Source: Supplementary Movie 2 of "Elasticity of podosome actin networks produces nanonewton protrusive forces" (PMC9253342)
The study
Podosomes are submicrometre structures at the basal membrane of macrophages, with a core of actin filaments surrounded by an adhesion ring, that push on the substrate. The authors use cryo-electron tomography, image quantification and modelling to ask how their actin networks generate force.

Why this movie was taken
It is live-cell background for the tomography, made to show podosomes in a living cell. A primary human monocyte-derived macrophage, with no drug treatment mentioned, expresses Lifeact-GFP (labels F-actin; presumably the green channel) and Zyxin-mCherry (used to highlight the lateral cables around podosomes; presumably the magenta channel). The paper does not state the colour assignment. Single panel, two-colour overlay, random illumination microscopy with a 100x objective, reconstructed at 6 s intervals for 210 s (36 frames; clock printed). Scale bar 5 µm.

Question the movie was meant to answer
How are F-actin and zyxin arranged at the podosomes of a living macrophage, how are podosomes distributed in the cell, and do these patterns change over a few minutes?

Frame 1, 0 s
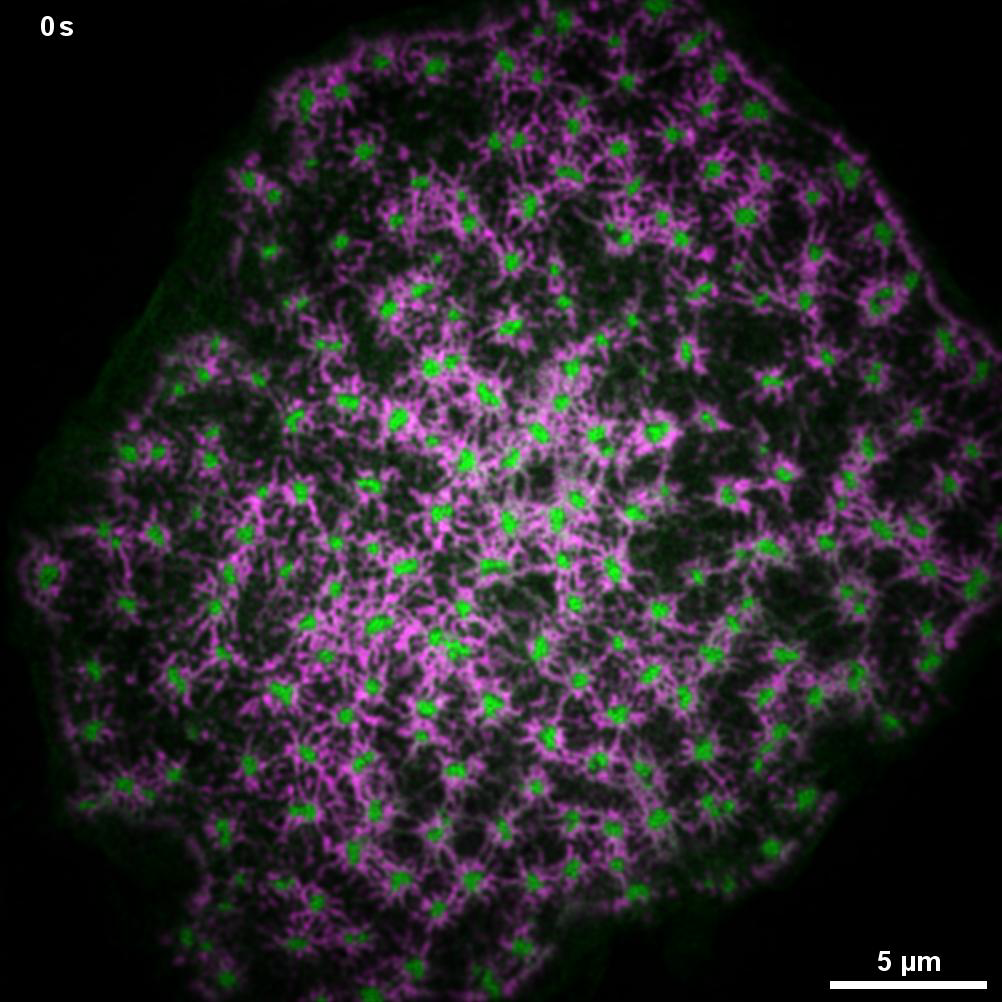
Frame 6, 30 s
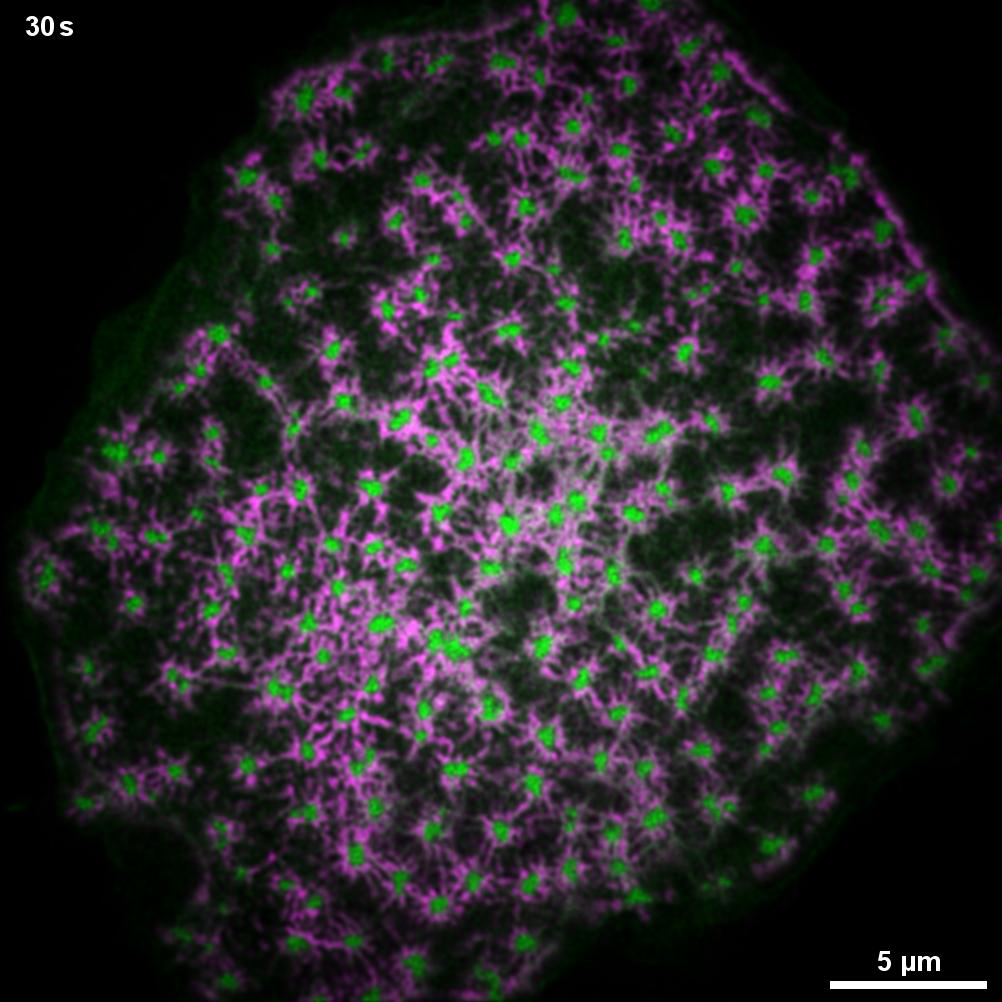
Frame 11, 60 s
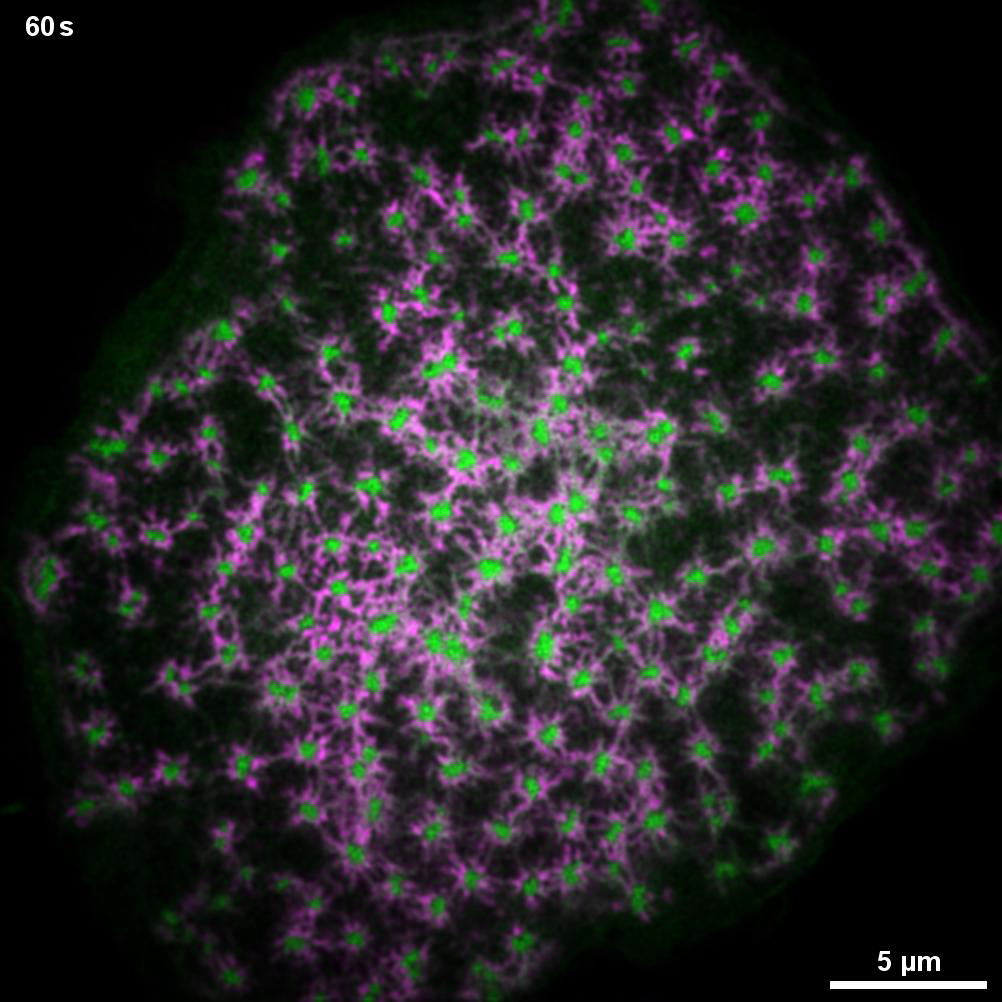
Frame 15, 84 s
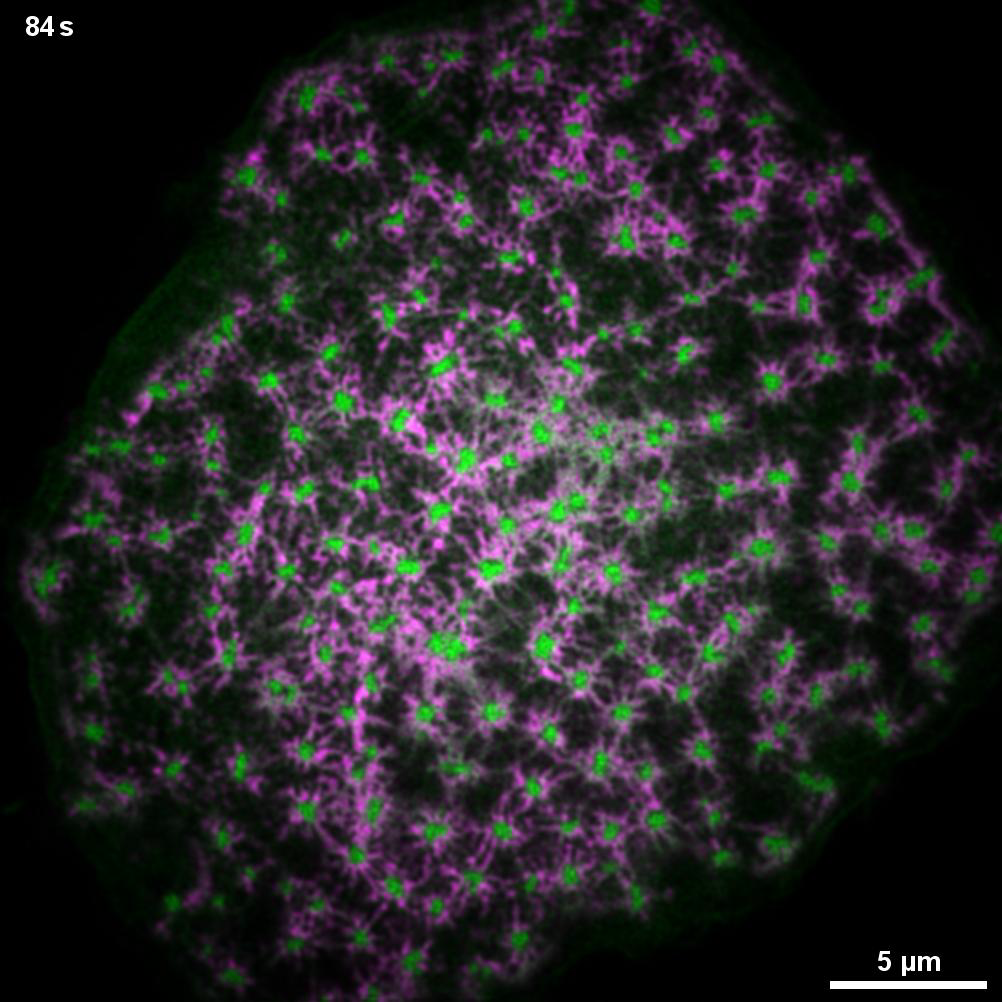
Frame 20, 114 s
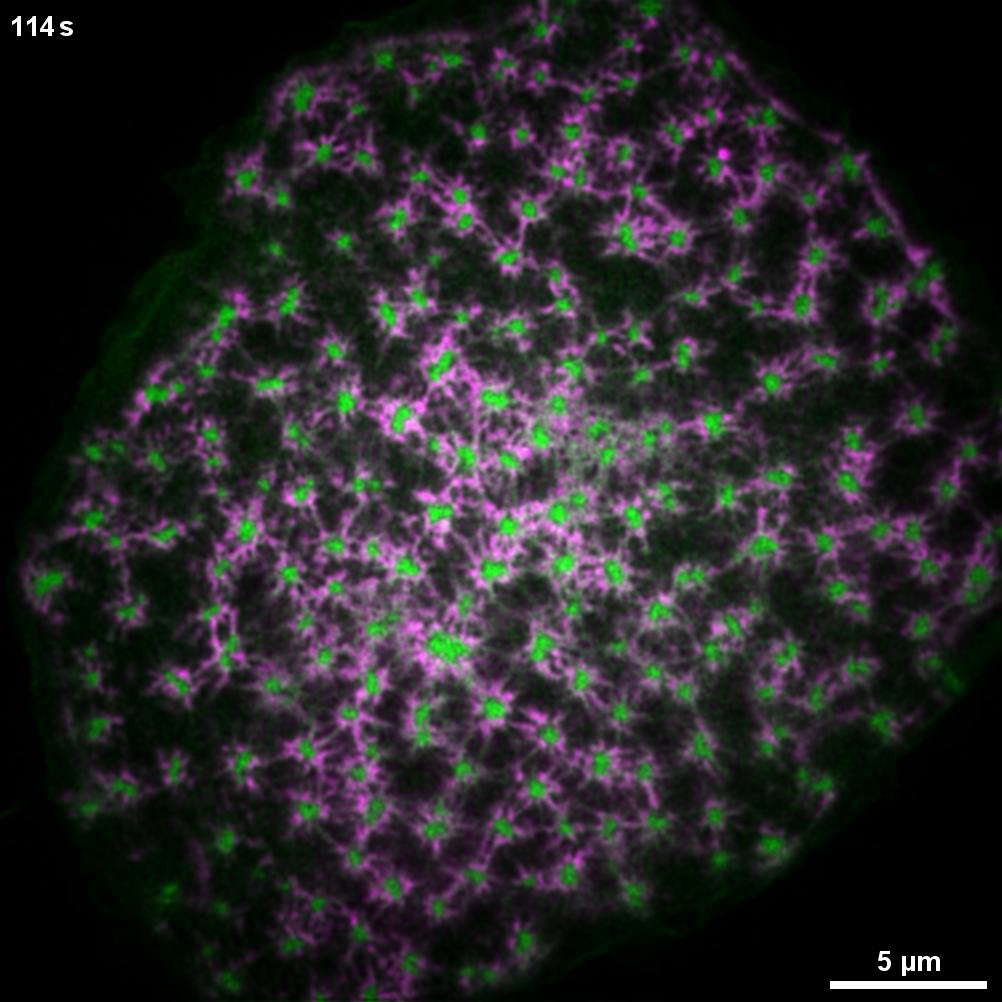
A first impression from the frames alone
Podosome sites that lose most of their core actin later carry a core again at nearly the same place. The frames show two examples. One elongated core becomes a diffuse patch by about frames 10-13 and is bright again by frames 17-20. A second, beside the cluster, fades around frames 14-20 and is hard to see for about a minute. A compact core then stands at essentially the same position in frames 29-36, although the neighbours around it have rearranged. The earlier notes reported only the first return. Inference: an adhesion, membrane or matrix feature may mark a site after its F-actin falls, so that visible core lifetime underestimates site lifetime. Chance re-nucleation within a lattice whose spacing is set by neighbours, or axial movement of the core, would look similar.

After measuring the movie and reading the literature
Two podosome cores dim and recover without vanishing
Two actin-rich adhesion dots in one living macrophage dim by roughly half and recover once, but both (2 of 2) can be followed through all 36 frames, so they are not evidence for lost dots being reborn at a remembered site.

First, what was not shown. Neither named core disappears (0 of 2), site memory is not demonstrated, periodic oscillation is not demonstrated for these two cores, and the test that would settle the cause, integrin or vinculin with actin in 3D, cannot be run on this movie.

What is seen is partial dimming. Podosome cores are dense actin columns that push on the substrate. The upper core loses about two thirds of its excess Lifeact signal at a fixed spot near frame 11, and the core beside the multilobed cluster about half near frames 15-16; both recover. Drift, repeated frames, green bleaching and global defocus do not explain it. Both are unbroken 36-frame tracks, and when followed they lose 42-44%. A peak remains in every frame even with a finer filter. The 'hard to see for a minute' core dims, changes from streak to spot, and is already recovering at frame 17.

These dips are the deep tail of a continuous range: 13 of 269 tracks reach 0.65 or less and none 0.33. A second cell has dips as deep, though in a mixed-label channel. Each named core dips once only. Zyxin around cores co-varies with actin (r=0.42, mismatched 0.01) and weakens at both sites, so zyxin does not visibly hold the place. Sub-peaks rearrange within 0.2-0.4 µm at both, so local replacement by an adjoining sub-core stays open at about 15%.

Do truly lost cores return? A position-based test said yes in four of six settings, against my reading, but its cases were mostly wobbling cores, with one ambiguous peripheral site. Counting isolated track deaths and births gave 1 nominal return in 46 losses, 0.23 expected, p=0.20, not convincing by eye. The method recovers 24 of 24 artificially blanked cores. With 31 births and 210 s, a return rate below about 10%, or slow return, could be missed.

The source paper uses the movie for podosome distribution; Figs 1-4 contain no live imaging, though the authors tell referees that podosomes oscillate. Lifeact oscillation in primary human macrophages is published (PMC5802837), as is correlated actin and vinculin oscillation (PMC10202956). The proposed idea itself was published in 2014: β2-integrin arrays host returning cores at about 17% of sites (PMC4179490).

Conclusion: a real but partial dimming of two cores in one cell, most likely known core fluctuation with wobble (inference). It is not evidence for site memory.

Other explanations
1. Local replacement: an adjoining sub-core or fission product takes over within 0.2-0.4 µm; about 15%. For: sub-peak shifts in 2 of 2, E1 displacement. Against: no empty frame, unbroken tracks. Not separable at 6 s in 2D.
2. Site memory after true loss; about 4% for these two. For: precedent in dendritic cells (PMC4179490); one early position test gave an excess. Against: 0 of 2 cores is ever absent; 1 nominal return in 46 isolated losses within 12 px, 0.23 expected, p=0.20, and that one is not visible in frames. The same method found 24 of 24 cores artificially blanked for 10 frames. If every site were followed long enough, one or fewer in 46 would have p=0.05 at a 10% return rate and 0.002 at 17%; late losses have short follow-up, so a low or slow return rate is not excluded. The missing test, integrin or vinculin in 3D, cannot be run here.
3. Axial movement of the core: a version of the main reading, not separable from it. Global green defocus is argued against.
4. Artefact of display, bleaching or repeats; about 3%.

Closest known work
PMC4179490 (opened, passages), nearest to the proposed idea: in dendritic cells, stable β2-integrin arrays host repeated core formation at the same or adjacent sites; about 17±3% of sites (810 podosomes, six plaques) hosted a returning core. Differs: cell type, integrin label, true disappearance.
PMC5802837 (opened, passages), nearest to the pixels: in primary human macrophages Lifeact intensity of single podosomes oscillates with several peaks, read as Z movement. Differs: repeated cycles there, one dip each here; no zyxin.
PMC10202956 (opened, passages): core actin and vinculin oscillate highly correlated over minutes in dendritic cells. Differs: vinculin, cell type.
PMC5062568 (opened, passages): states actin, vinculin and zyxin fluctuate at single podosomes depending on myosin IIA, citing earlier work.
Left as new: only the detail that zyxin co-varies with core actin in one macrophage by RIM, an expected extension.

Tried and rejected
Position-based return test, main movie, six settings: excess in four (for example 5 of 22 against about 0.8 expected at spots without core history, p=0.001; 3 of 8, p=0.002; 3 of 11, p=0.007; 4 of 20, p=0.009) and none in two (1 of 14, p=0.30; 2 of 15, p=0.12). This went against my reading. A gallery of six flagged sites showed mostly cores wobbling out of and into the 10 px window, one being the edge of E2; one peripheral site (x610 y869) fades and may faintly re-form, so at least one real return is not excluded. Track-based test: no significant excess at 8, 12, 16 or 20 px (1 of 46 each; p=0.09, 0.20, 0.34, 0.50). Its blanking control is an idealised complete loss at static, isolated cores. Gallery in a check had x and y swapped and is not used. First cross-correlation gave NaN, redone in a check. Neighbour synchrony: mean correlation 0.06-0.09, two bins NaN, not pursued.

